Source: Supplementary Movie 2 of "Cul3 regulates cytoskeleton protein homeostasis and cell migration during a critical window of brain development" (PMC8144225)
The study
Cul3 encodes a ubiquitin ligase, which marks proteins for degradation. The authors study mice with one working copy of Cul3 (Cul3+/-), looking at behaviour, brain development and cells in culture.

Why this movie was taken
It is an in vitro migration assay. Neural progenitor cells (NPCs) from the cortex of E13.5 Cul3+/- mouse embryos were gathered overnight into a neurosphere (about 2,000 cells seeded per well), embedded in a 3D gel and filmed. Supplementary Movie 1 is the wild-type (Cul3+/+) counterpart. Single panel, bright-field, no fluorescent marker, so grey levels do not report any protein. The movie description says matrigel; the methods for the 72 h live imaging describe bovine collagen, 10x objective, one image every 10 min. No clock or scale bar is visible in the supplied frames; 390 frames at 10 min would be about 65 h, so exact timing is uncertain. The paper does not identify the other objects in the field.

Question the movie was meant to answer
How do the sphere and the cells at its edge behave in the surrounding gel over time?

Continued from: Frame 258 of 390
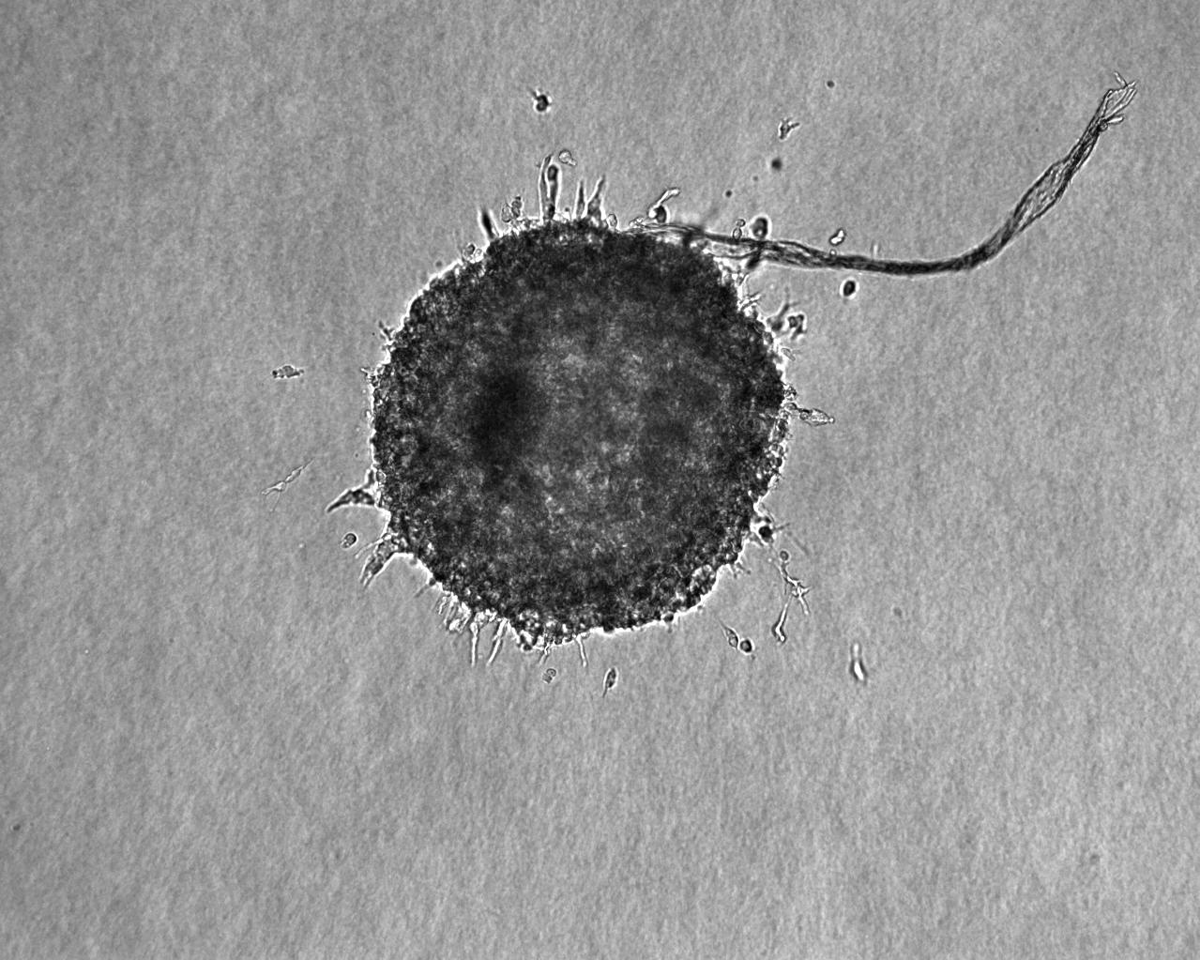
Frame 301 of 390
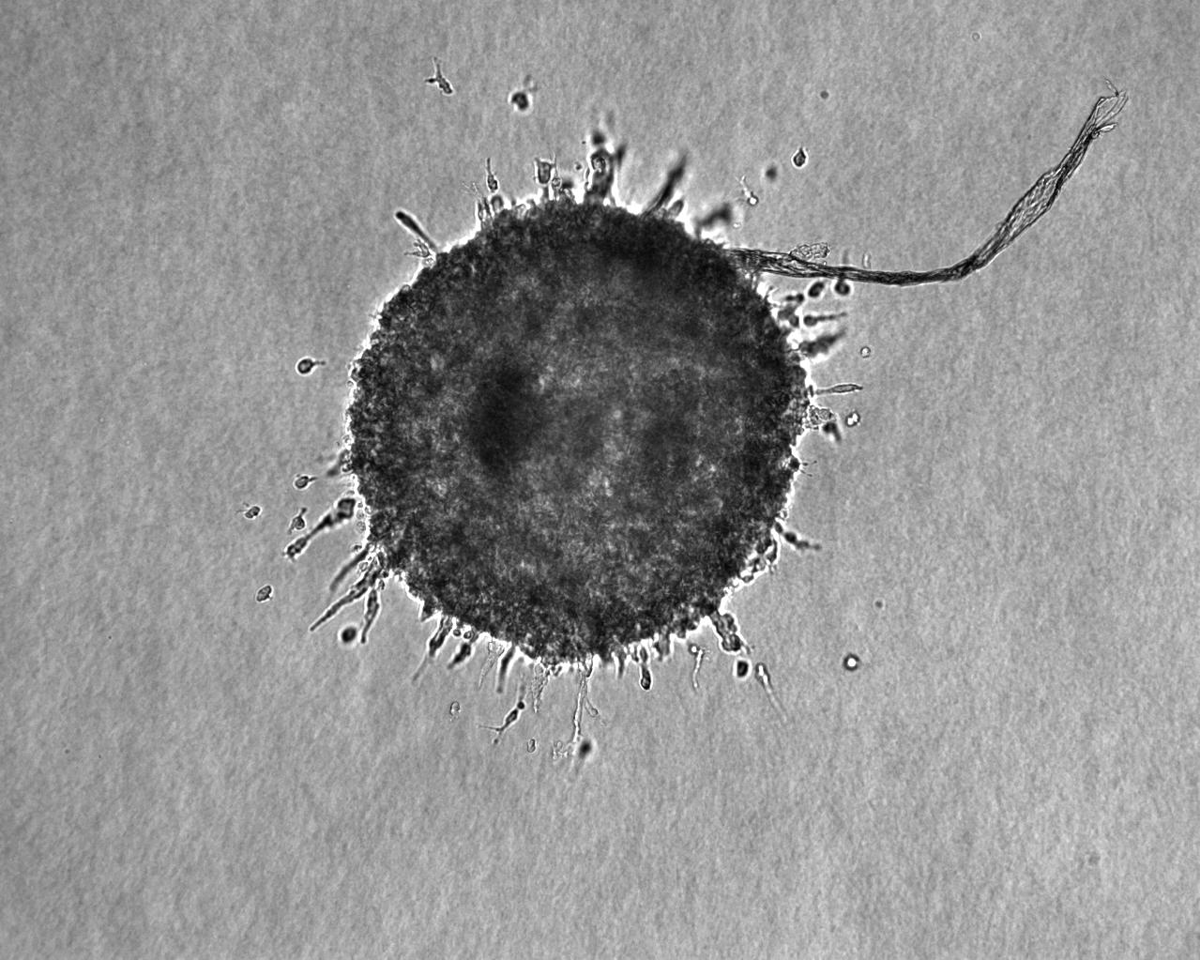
Border cells now polarise outward more strongly, and many still attached at the rim form longer, thicker radial columns. About twenty cells or close pairs lie free, against fourteen. The clearest new burst is at the lower left and left, where columns lengthen and several compact or short-process cells appear beyond them, mostly over the last 3-4 h. Such columns could be single elongated cells or short chains.

Above the sphere, the parked cell holds out a long process for about 3 h but hardly follows it, then retracts into a compact, lobed body that stays put. Protrusion alone is therefore not enough; the tip must also grip. The second body that appears near it is a newcomer: a thin cell with a branched tip stretches out from the rim, breaks its trailing thread and moves on outward.

Escape remains reversible. The lower-right string compacts and is largely regained by the advancing rim, weakening the shared-path idea. The outermost cell there stays round for about 5 h, too long for ordinary mitosis, but briefly puts out a process near the end, so it is probably stalled rather than dying. The sphere widens another 10%.

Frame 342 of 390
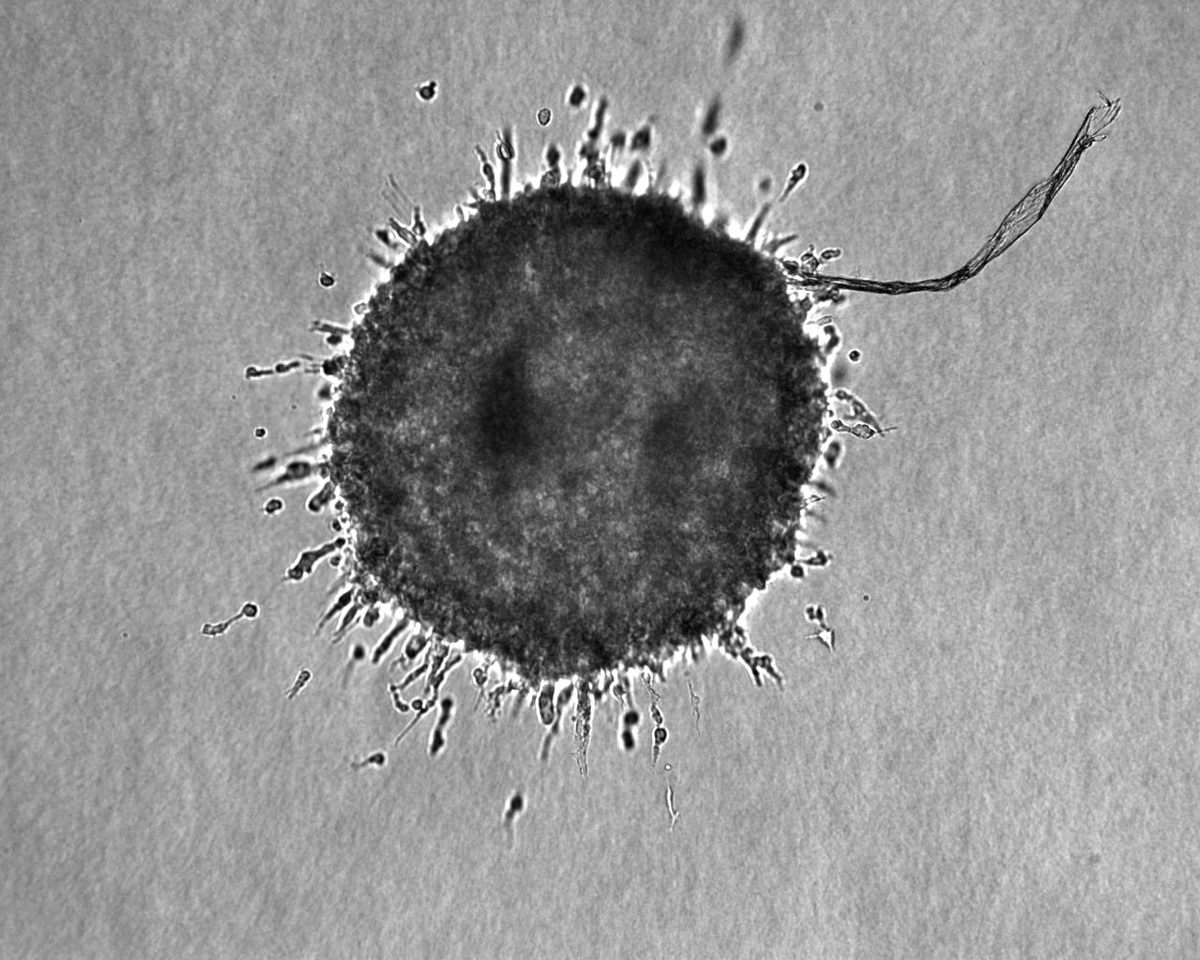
Outward polarisation now involves most of the rim, and cells detach from several sides at once. About twenty-five cells or close pairs are free, against twenty. Columns become denser at the top and lower left, and beaded ones appear on the left in the last 2-3 h, perhaps cells in short chains.

Free cells still move in bursts. A blurred cell at the upper right stretches from the rim and travels almost radially for about 3 h, with another body in line behind it, so invasion extends out of the focal plane. Above the sphere, the long-lived dark cell that had been stuck crawls roughly parallel to the rim for about 3 h, then parks. Its branched neighbour, a more recent escapee from the rim, retracts its processes early and stays rounded and almost still for about 5 h. Losing its processes probably costs a cell its traction.

The long-rounded lower-right cell drifts inward, only partly carried by the gel, which is itself being drawn toward the sphere, then extends processes late, as a stalled cell would. The sphere widens about 10%, recapturing some nearby cells and remaining dominant.

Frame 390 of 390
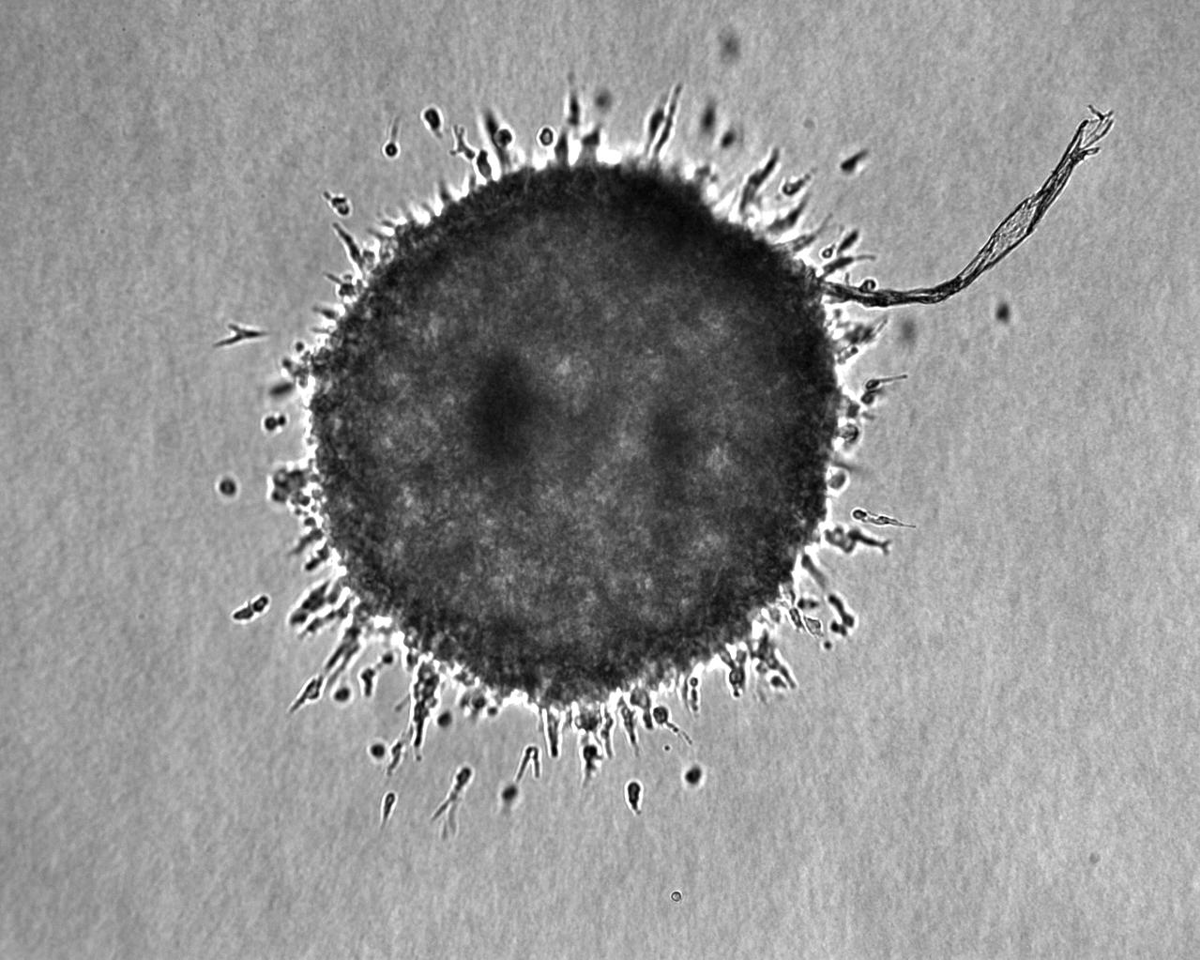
Invasion ends as it ran, with many cells leaving in short bursts around an intact sphere: about thirty cells or close pairs lie free, against twenty-five, and radial columns ring the rim.

The fastest traveller, below the sphere, is very thin and probably a detached process rather than a whole cell: at the start of the interval it lies just beyond a rounded cell body with a process aimed along the same line. It runs outward about a fifth of a sphere diameter in under 3 h, then rounds into a body little more than half the width of its neighbours and stays almost put for 5 h. If so, the motor and grip for movement sit in the leading process itself. At upper left a process leads and the body follows in 1-2 h, consistent with forward nuclear translocation, before slowing. Below the strand one cell parks out of focus; another later appears farther out, away from the strand. The cell that had travelled radially at upper right loses its elongated shape and barely moves. Sustained traction, not exit alone, therefore also limits spread.

The sphere widens another 8-10%, reaching about 2.5 times its starting width through some unresolved mix of proliferation, flattening and loosening. Whether losing one Cul3 copy slows invasion requires the wild-type movie.

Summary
The neurosphere is a cohesive ball of cortical progenitors, probably with some newborn neurons. To leave, a border cell extends a process, grips the matrix, releases its neighbours and pulls its body forward. Times assume 10 min per frame.

At first cohesion dominates. Border cells probe in the first 2 h, and by about 10 h (frame 62) some five cells lie free. Until about 35 h (frame 209) escape is slow, while outward polarisation spreads around the rim and free cells reach only about ten. Exit then accelerates to about fourteen by 43 h, twenty by 50 h (frame 301) and thirty by 65 h (frame 390), when radial columns ring the rim.

Free cells move in bursts of 1-4 h, then often shorten, round up and stall for hours; some turn back. At least one probably divides in the gel (frames 209-216), but most apparent doublets are shape changes or new arrivals from the rim. Meanwhile the sphere widens about 2.5-fold and overtakes many escapees, while the gel around it is drawn inward.

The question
The movie answers this clearly in description, but only partly in mechanism. The sphere stays intact and expands steadily, while its edge changes from a sharp border with a few short projections (frame 1) to a rim of outward-pointing columns with many free cells (frames 301 and 390). Cells leave individually or perhaps in short chains, on most sides, and few get far: nearly all end within about a quarter of the final sphere diameter from the rim. Frames 62 and 209 show the slow early phase.

The one wild-type sphere starts slightly smaller and widens about 2.7-fold, so growth is similar. It sheds cells sooner: about twice as many lie free at frames 209 and 258, and one is already more than half a sphere diameter out by frame 209. That agrees with the authors' description of slower mutant migration, but one sphere of each genotype cannot establish it. Cell identity, division versus flattening, and out-of-focus escapees remain unresolved.

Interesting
1. The matrix is pulled inward. Gel texture, specks and the strand shift toward the sphere on all sides, by about a sixth of its starting diameter near it by frame 301. Through frame 301 the shift falls with distance, unlike a zoom or uniform shrinkage. The wild-type gel does the same, so it is not a mutant trait. Tumour spheroids contract collagen this way [PMC7192581], and actomyosin traction by rim cells is the likely cause here. It adds to some cell returns but does not explain them all. Confidence is high for the movement, moderate for the cause. Inhibit myosin II and compare genotypes.

2. Growth looks rapid. If the sphere stayed round, 2.5-fold widening means about 15-fold volume, or a doubling roughly every 17 h, near known progenitor cycle times. Flattening or loosening would lower this. Widening is certain, its cause is not. Use optical sectioning, nuclear counts and EdU.

3. Escape rises faster than the rim lengthens: about sixfold from frame 62 to 390, against roughly twofold. Newborn neurons may accumulate, or cells may soften or remodel the matrix. Confidence is moderate, as counts are approximate. Stain for PAX6, TBR2 and DCX, and inhibit division or matrix proteases.

